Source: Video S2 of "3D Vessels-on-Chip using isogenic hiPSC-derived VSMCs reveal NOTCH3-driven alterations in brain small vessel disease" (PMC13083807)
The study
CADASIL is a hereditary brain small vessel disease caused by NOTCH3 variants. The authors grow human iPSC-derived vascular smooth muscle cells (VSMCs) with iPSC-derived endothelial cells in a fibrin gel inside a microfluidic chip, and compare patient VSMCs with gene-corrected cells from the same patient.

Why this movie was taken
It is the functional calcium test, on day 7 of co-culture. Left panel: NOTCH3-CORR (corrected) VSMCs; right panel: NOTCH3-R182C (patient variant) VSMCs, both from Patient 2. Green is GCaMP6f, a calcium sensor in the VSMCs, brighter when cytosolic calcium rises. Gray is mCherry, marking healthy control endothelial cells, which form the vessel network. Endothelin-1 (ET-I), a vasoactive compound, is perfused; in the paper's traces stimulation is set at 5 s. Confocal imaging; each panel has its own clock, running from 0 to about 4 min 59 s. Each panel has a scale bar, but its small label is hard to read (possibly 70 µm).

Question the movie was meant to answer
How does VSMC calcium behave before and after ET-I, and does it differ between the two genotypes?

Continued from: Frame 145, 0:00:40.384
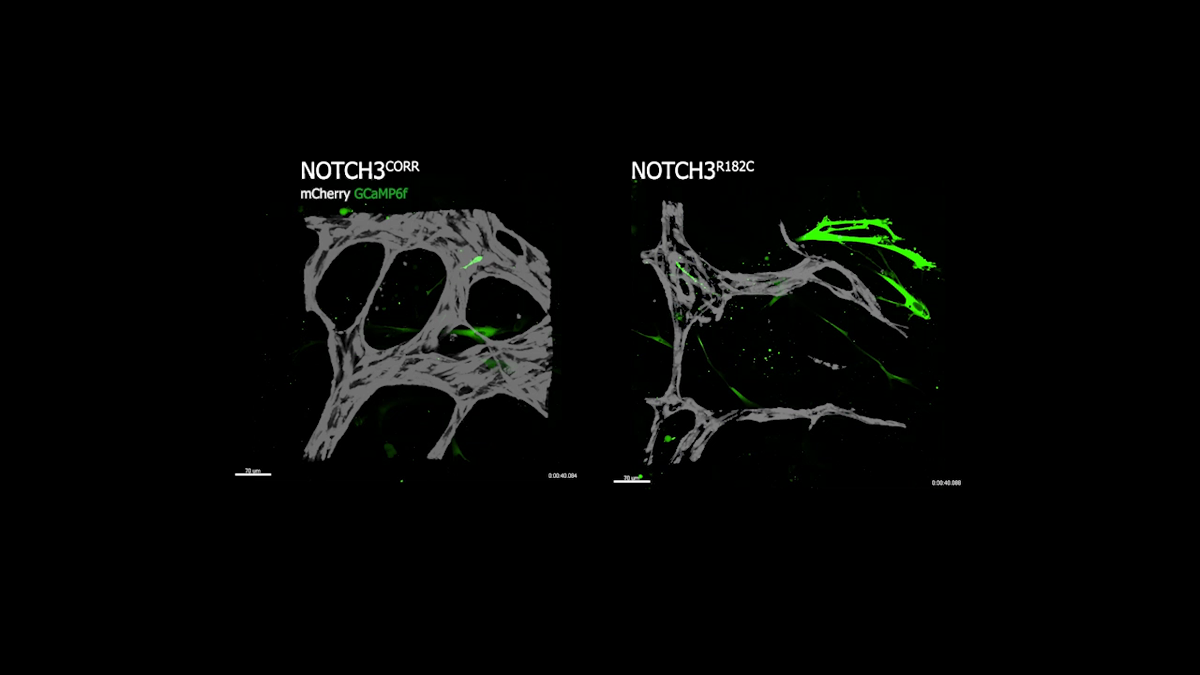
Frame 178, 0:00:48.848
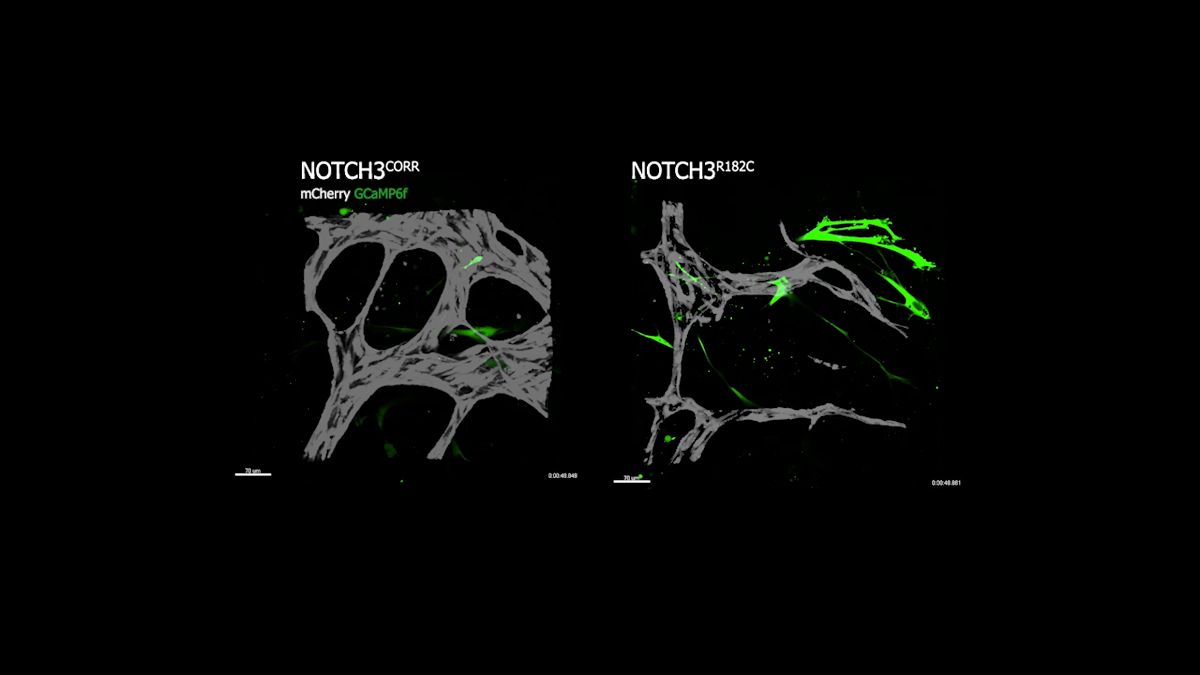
The R182C VSMC astride the vessel fires again, so its recovery was a pause between calcium rises. Its GCaMP6f signal stays low until about 43 s, climbs steeply through the body and arms by 46 s, and is intense by 48 s, roughly 35 s after its first steep rise. Lasting ETA desensitisation therefore cannot explain the pause. SERCA probably refilled the stores while IP3 signalling persisted, allowing another release. Two peaks suggest oscillation but do not establish a rhythm.

Other R182C cells join separately: a thin process crossing the upper vessel cluster refires at 41–45 s, the spindle-shaped cell beside the narrow descending vessel rises from about 42 s until the end of the interval, and the thin upper end of the slender cell near the lower vessel brightens gradually. Their staggered timing fits independent stores, though weak coupling is possible.

The corrected culture also recruits late cells: an arched process in the mesh opening below the lower vessel rises from about 40 to 47 s, and the faint cell beside the lower branch peaks near 43 s. The junction cell holds its renewed signal. A second round of activation therefore occurs in both genotypes, about 35–45 s after nominal stimulation.

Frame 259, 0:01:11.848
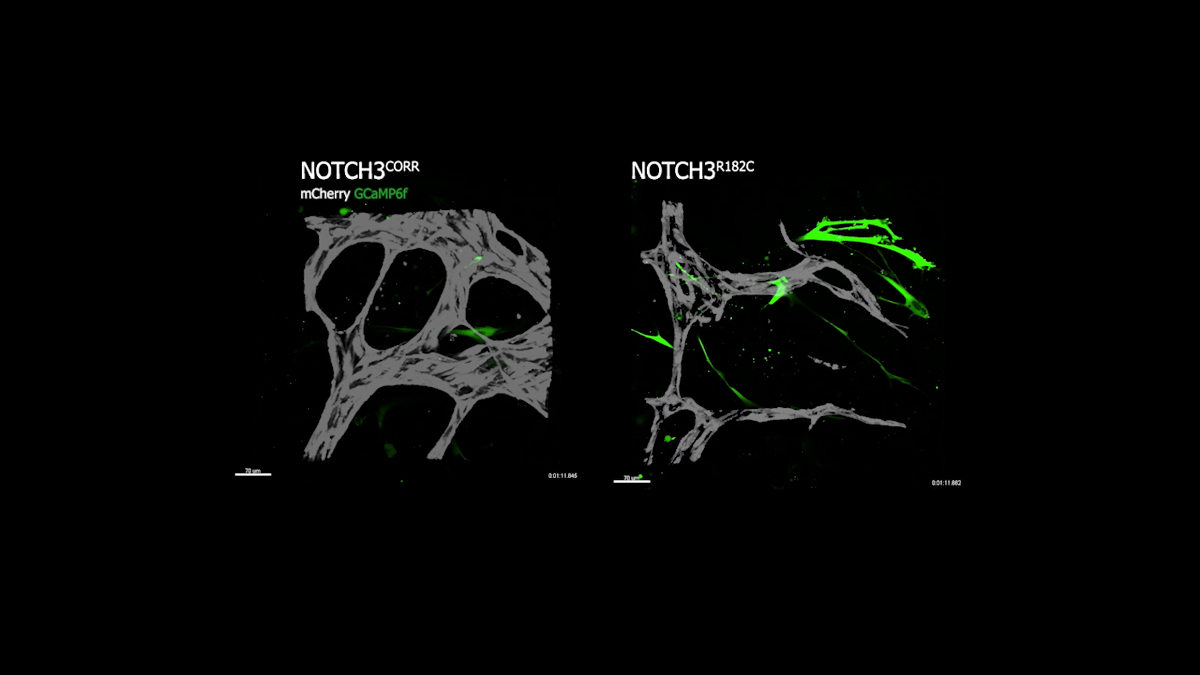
Recovery and new activation overlap in the R182C VSMCs over these 23 s. The broad spindle-shaped cell beyond the vessel loop, high since its first rise, begins to recover: GCaMP6f slips slowly from about 50 s and faster after 60 s, losing nearly half its body signal and exposing the nucleus. SERCA and plasma-membrane export now probably outpace waning entry. Its tip has meanwhile drawn in further. The cell astride the vessel peaks near 55 s and only begins to ease after about 60 s, a longer response than its first.

Three other sites rise. Along the slender cell near the lower vessel, signal creeps from the thin upper end down its length. The branched process in the gel falls to about 60 s and then climbs a second time. A VSMC lying along the lower vessel starts near 58 s. Such slow, staggered rises suggest local store release or entry and not one peptide pulse.

The corrected culture only declines: the junction cell fades steadily and the cell partly hidden by the lower vessel nearly disappears, while the gel-spanning cell stays moderate.

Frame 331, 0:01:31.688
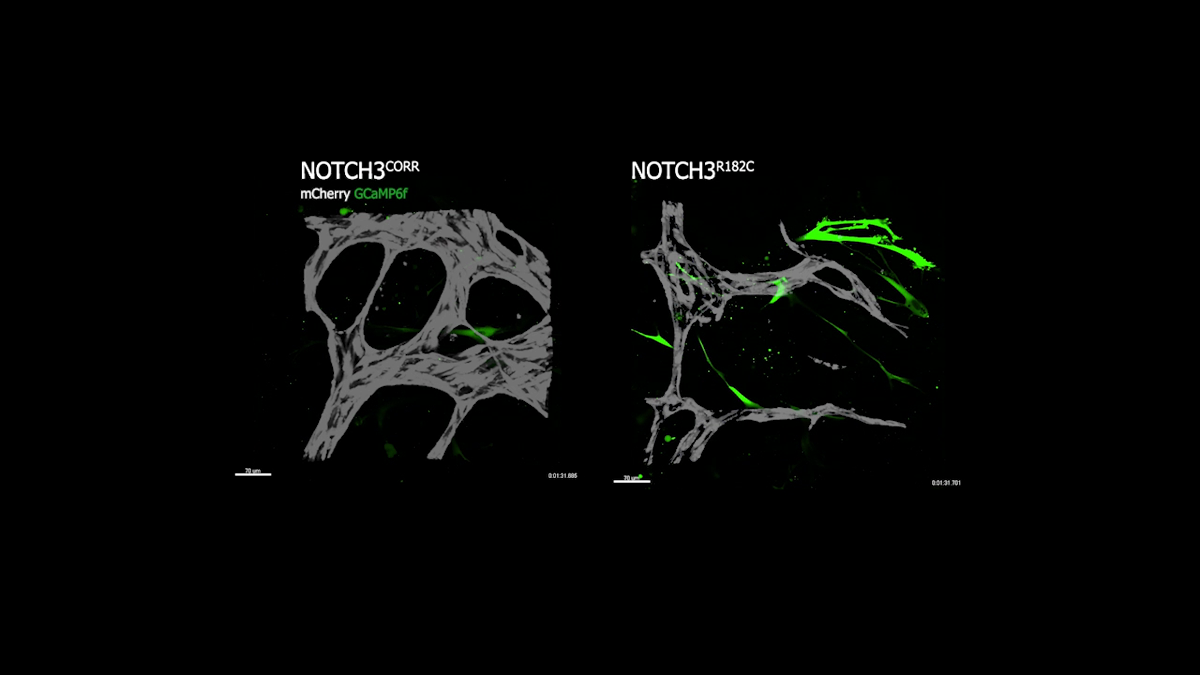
Late activation still spreads through the R182C VSMCs while other cells recover. In the slender VSMC reaching toward the lower vessel, the thick end nearest the vessel climbs from about 75 to 84 s and then holds. It fires last in a rise that entered the thin upper end near 40 s and crept downward, so calcium took about 45 s to travel the strand, far slower than the few-second spread in the spindle-shaped cell. Slow local release, gradual entry or passage between two abutting cells could explain this.

Neighbours are active too: the branched process in the gel completes its second rise by about 75 s, the VSMC along the lower vessel keeps brightening, and a faint cell below that vessel starts near 88 s. The broad spindle-shaped cell keeps clearing calcium, and the cell astride the vessel now declines slowly.

In the corrected culture, the junction cell fades almost completely by about 85 s and the faint cells below the vessels dim further, with no replacement firing. The gel-spanning cell persists, slightly dimmer. Its recovery remains partial, as in many R182C cells.

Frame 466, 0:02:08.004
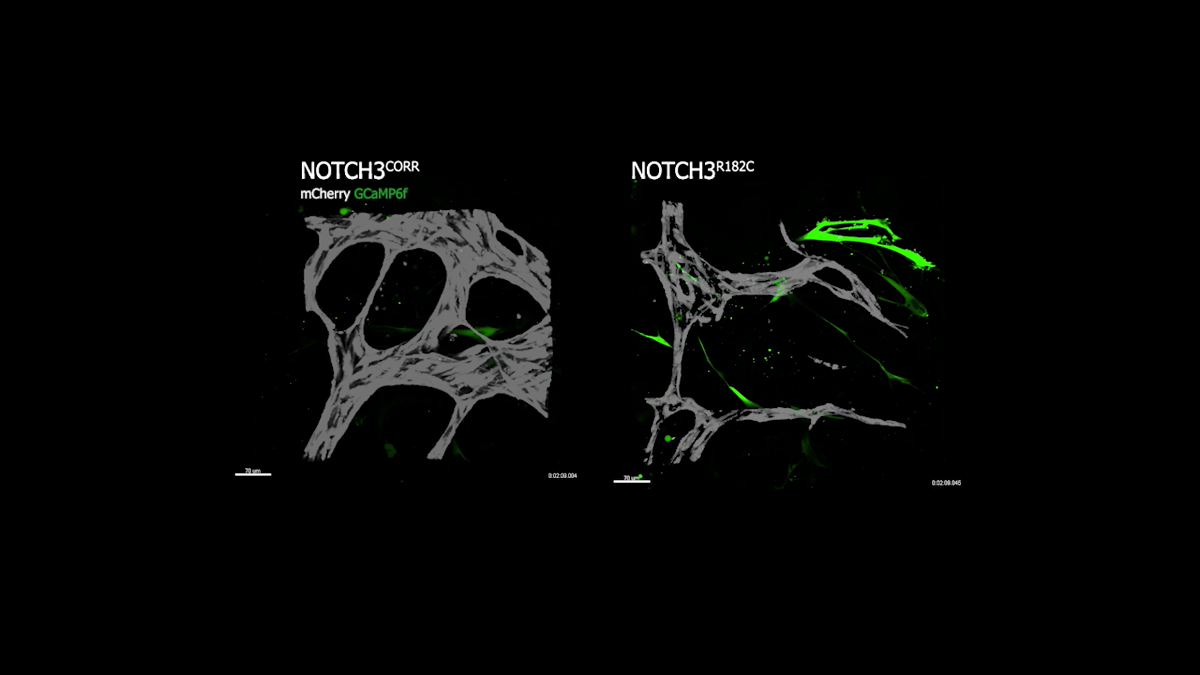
The R182C VSMC astride the vessel ends its second calcium rise. Having peaked near 55 s and eased since about 60 s, its GCaMP6f signal falls most steeply between about 92 and 110 s, first through the arms on the vessel and then the body, and flattens slightly above where it stood at the start. SERCA and plasma-membrane export probably now outpace waning entry, with some residual IP3 signalling or entry keeping calcium up.

The broad spindle-shaped cell beyond the vessel loop continues its slow decline, leaving its nucleus outlined, and a cell on the upper vessel cluster joins the decline from about 115 s. Below the lower vessel, a very faint R182C VSMC completes a rise from about 90 to 113 s, another late, independent activation. The long branched cell remains at display saturation, so its true course is hidden.

The corrected gel-spanning cell loses about a fifth of its signal, so some of the shared slow fading could be bleaching. The junction cell shows two weak flickers near 100 and 118 s, much smaller than its earlier rises.

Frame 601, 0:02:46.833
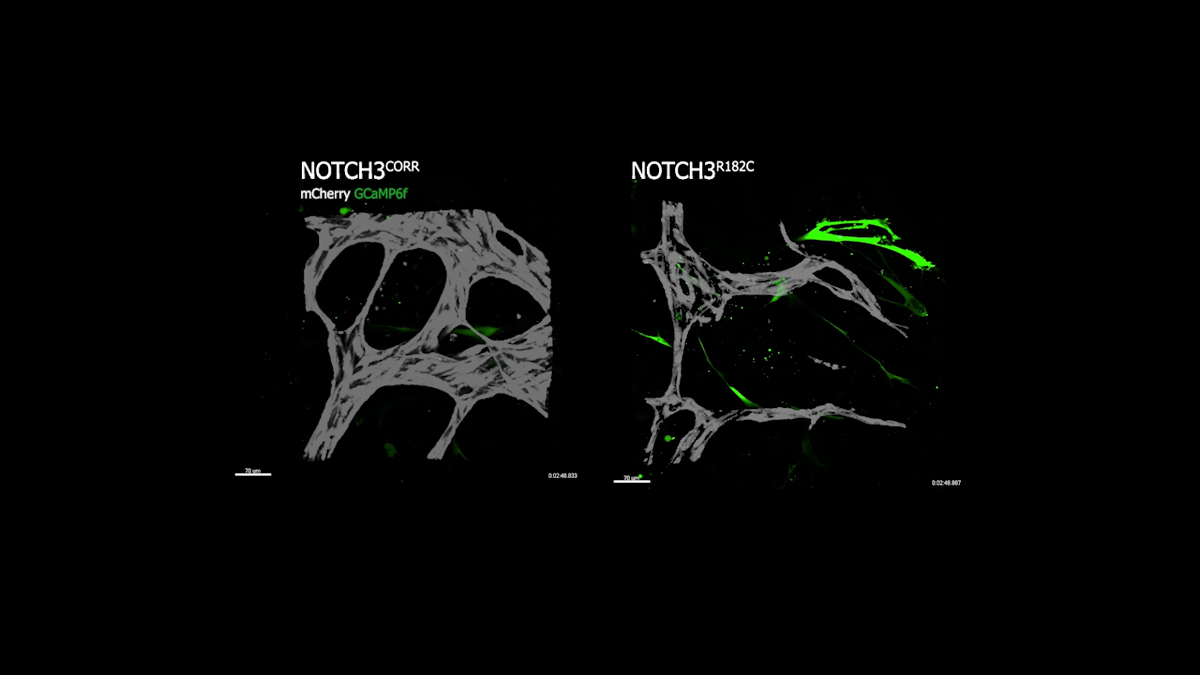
The VSMCs of both genotypes have entered a quieter late phase, but the corrected culture still fires once. The thin process in its middle mesh opening brightens from about 149 s, peaks near 154 s and is back at its resting level by about 165 s, while neighbouring cells and debris hold steady. A brief IP3-driven release from refilled stores would fit, followed by SERCA and plasma-membrane clearance; spontaneous activity is also possible this late.

No R182C VSMC clearly refires. GCaMP6f fades gradually in the broad spindle-shaped cell beyond the vessel loop, in the process crossing the gel, in the cell beside the descending vessel and in the faint cell below the lower vessel, while the cell astride the vessel has nearly levelled. Export probably still slightly outpaces residual entry there.

The corrected gel-spanning cell dims too, as do the faint cells below the vessels, so photobleaching could contribute to this slow decline, though not to any rise. The long branched R182C cell remains saturated and the slender cell near the lower vessel stays bright, but the corrected gel-spanning cell is also still well above its starting level, so recovery is incomplete in both cultures.

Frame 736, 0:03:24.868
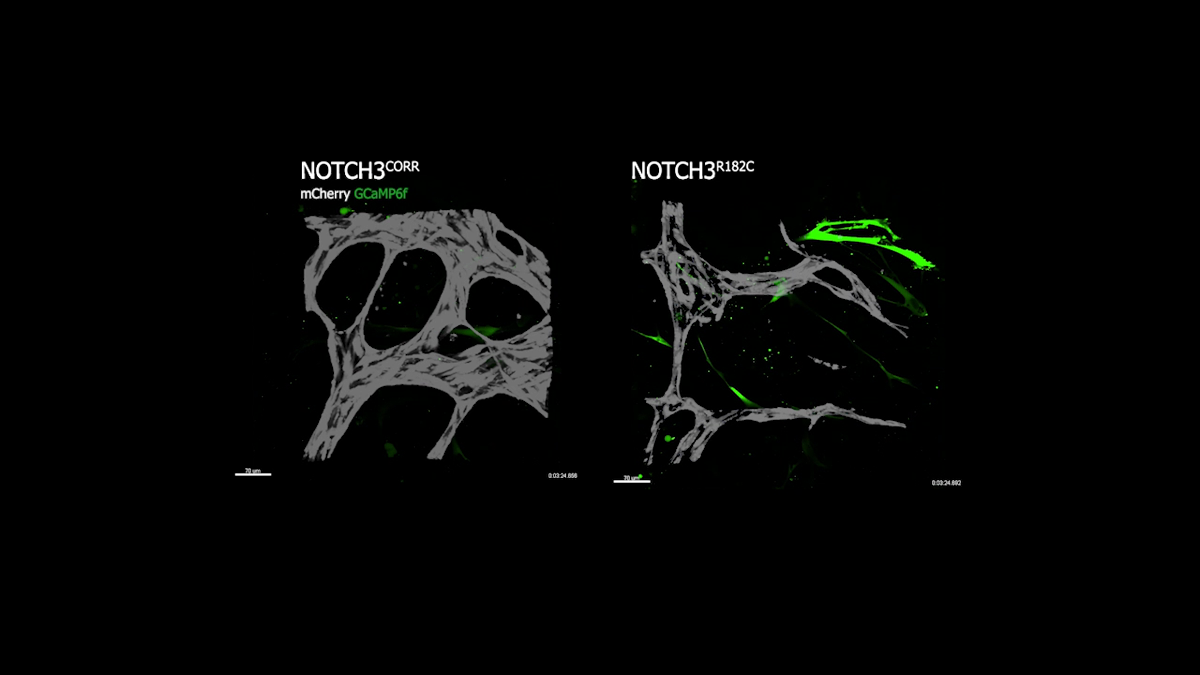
Two corrected VSMC sites fire about three minutes in. On the endothelial junction, GCaMP6f is just visible by about 178 s, becomes a bright spot with a slender tail along the vessel at a peak near 185 s, and is nearly gone by 200 s. A thin forked process outside the network brightens from about 186 s, peaks near 189 s and fades over the next 15–20 s. Other cells and specks hold steady, so a focal shift is unlikely. Brief IP3-driven release from refilled stores would fit, followed by effective SERCA and plasma-membrane clearance, although spontaneous activity is equally possible this late. Their onsets 8 s apart suggest independent cells, with slow coupling not excluded.

The R182C VSMCs show no comparable transient. The process crossing the gel and the cell beside the descending vessel each lose about a quarter of their signal, and the broad spindle-shaped cell fades only slightly, so clearance may still be finishing in some cells, with a possible share of bleaching. The slender cell near the lower vessel stays bright and the core of the long branched cell saturated.

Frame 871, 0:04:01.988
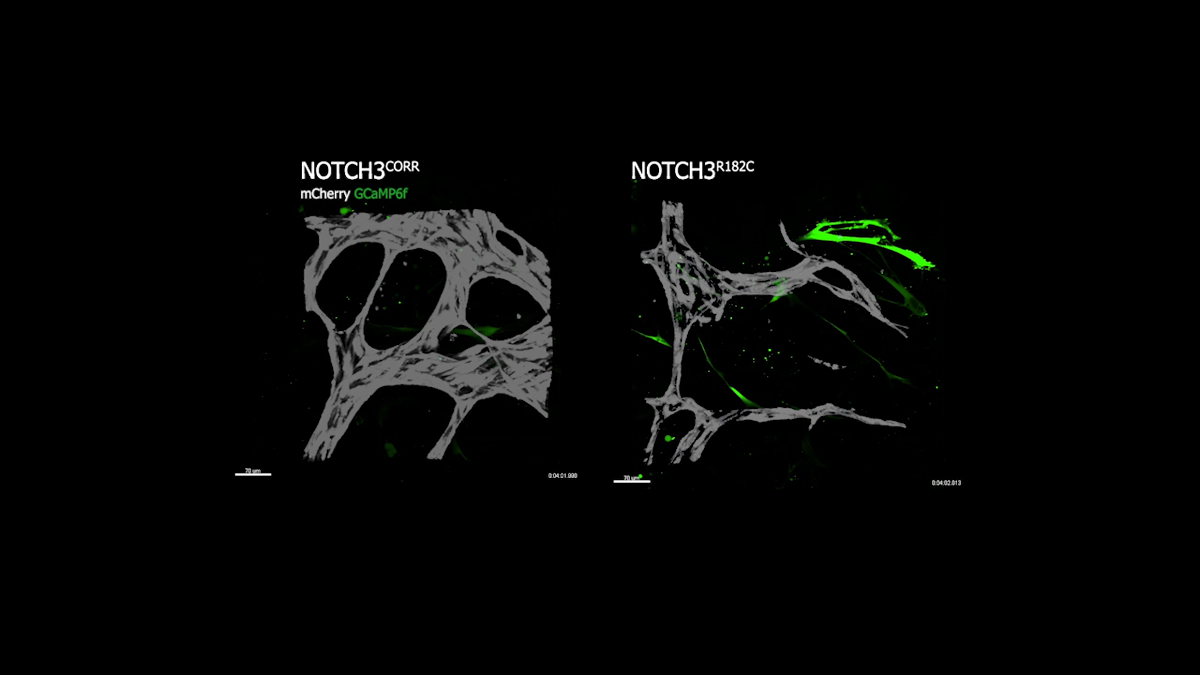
The corrected culture keeps firing while the R182C VSMCs settle. The thin process in the middle corrected mesh opening brightens again from about 217 s, peaks near 223 s and is down by about 232 s. It matches the same process's transient about 70 s earlier in size and length, so it is a repeated calcium event, probably release from refilled stores or spontaneous activity. The junction cell stays silent and the gel-spanning cell holds a low signal that is still above where it began.

In the R182C culture no cell fires. The cell astride the vessel, the cell beside the descending vessel and the broad spindle-shaped cell barely change, so calcium entry and export are probably close to balance. The process crossing the gel and the slender cell near the lower vessel still drift down, by slow clearance or bleaching. The long branched cell is saturated at its core, but its bright margin has been shrinking slowly, which suggests it too is declining.

Brightness alone does not show poorer R182C recovery: the spindle-shaped body and the cell astride the vessel are close to their starting levels, whereas the corrected gel-spanning cell is not.

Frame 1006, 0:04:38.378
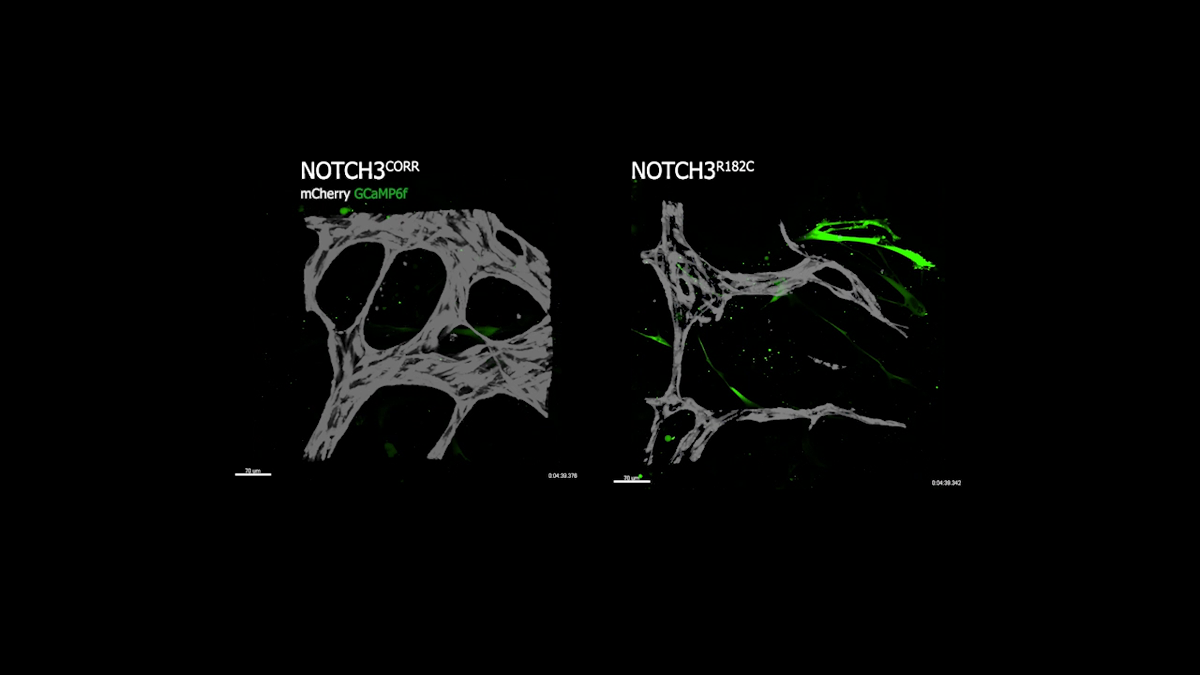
One corrected VSMC site fires again in an otherwise stable late state. The thin forked process outside the network brightens from about 254 s, peaks near 258 s and fades by about 272 s, roughly 70 s after its previous transient. Together with the similar spacing in the middle mesh opening, this suggests a slow cycle of store release and refilling, though two events per site cannot establish a rhythm. The gel-spanning cell keeps its low signal and the junction cell stays silent.

No R182C cell clearly fires or recovers further. GCaMP6f stays nearly level in the cell astride the vessel, its thin process, the cell beside the descending vessel and the broad spindle-shaped cell, and drifts down slightly in the slender cell near the lower vessel. Such stability suggests that entry and export balance in each cell, at a level set by its own pumps, channels and sensor content. Low IP3 or desensitised ETA receptors could explain the absence of new release there, but the movie cannot separate these.

The spindle-shaped cell's tip remains drawn in, as expected if it shortened and stayed so; whether the vessels narrowed cannot be judged from the fixed mCherry image.

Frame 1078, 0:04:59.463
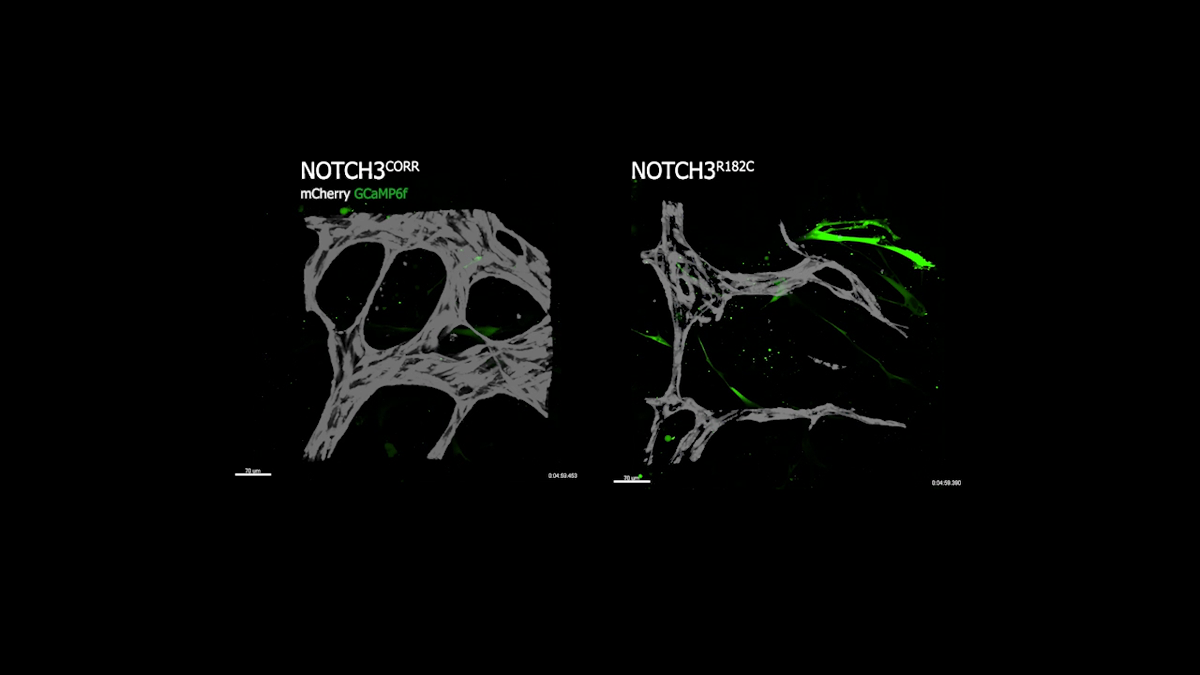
The corrected VSMC on the endothelial junction fires once more. Its GCaMP6f signal is absent at about 281 s, appears as a spot by 285 s, extends into a slender tail along the vessel at a peak near 291 s, and is fading by 296–299 s. This resembles its transient about 105 s earlier, suggesting that SERCA refills its stores and a little remaining IP3 signalling, or spontaneous activity, triggers release. The thin process in the middle mesh opening is also rising from about 294 s as the recording ends, about 70 s after its last event.

The R182C VSMCs stay level. The broad spindle-shaped cell's blunt tip now sits roughly 10–14 µm nearer its process than before stimulation, while nearby specks have hardly moved, so this cell probably contracted slowly.

Overall, both genotypes raise calcium after endothelin-1. In these fields, R182C cells start brighter, respond 1–5 s earlier and show long single or double rises, whereas several corrected cells go on firing briefly. Completeness of recovery does not separate them: cells in both cultures end above or near their starting level. Peptide arrival, sensor expression and few corrected cells limit the comparison.

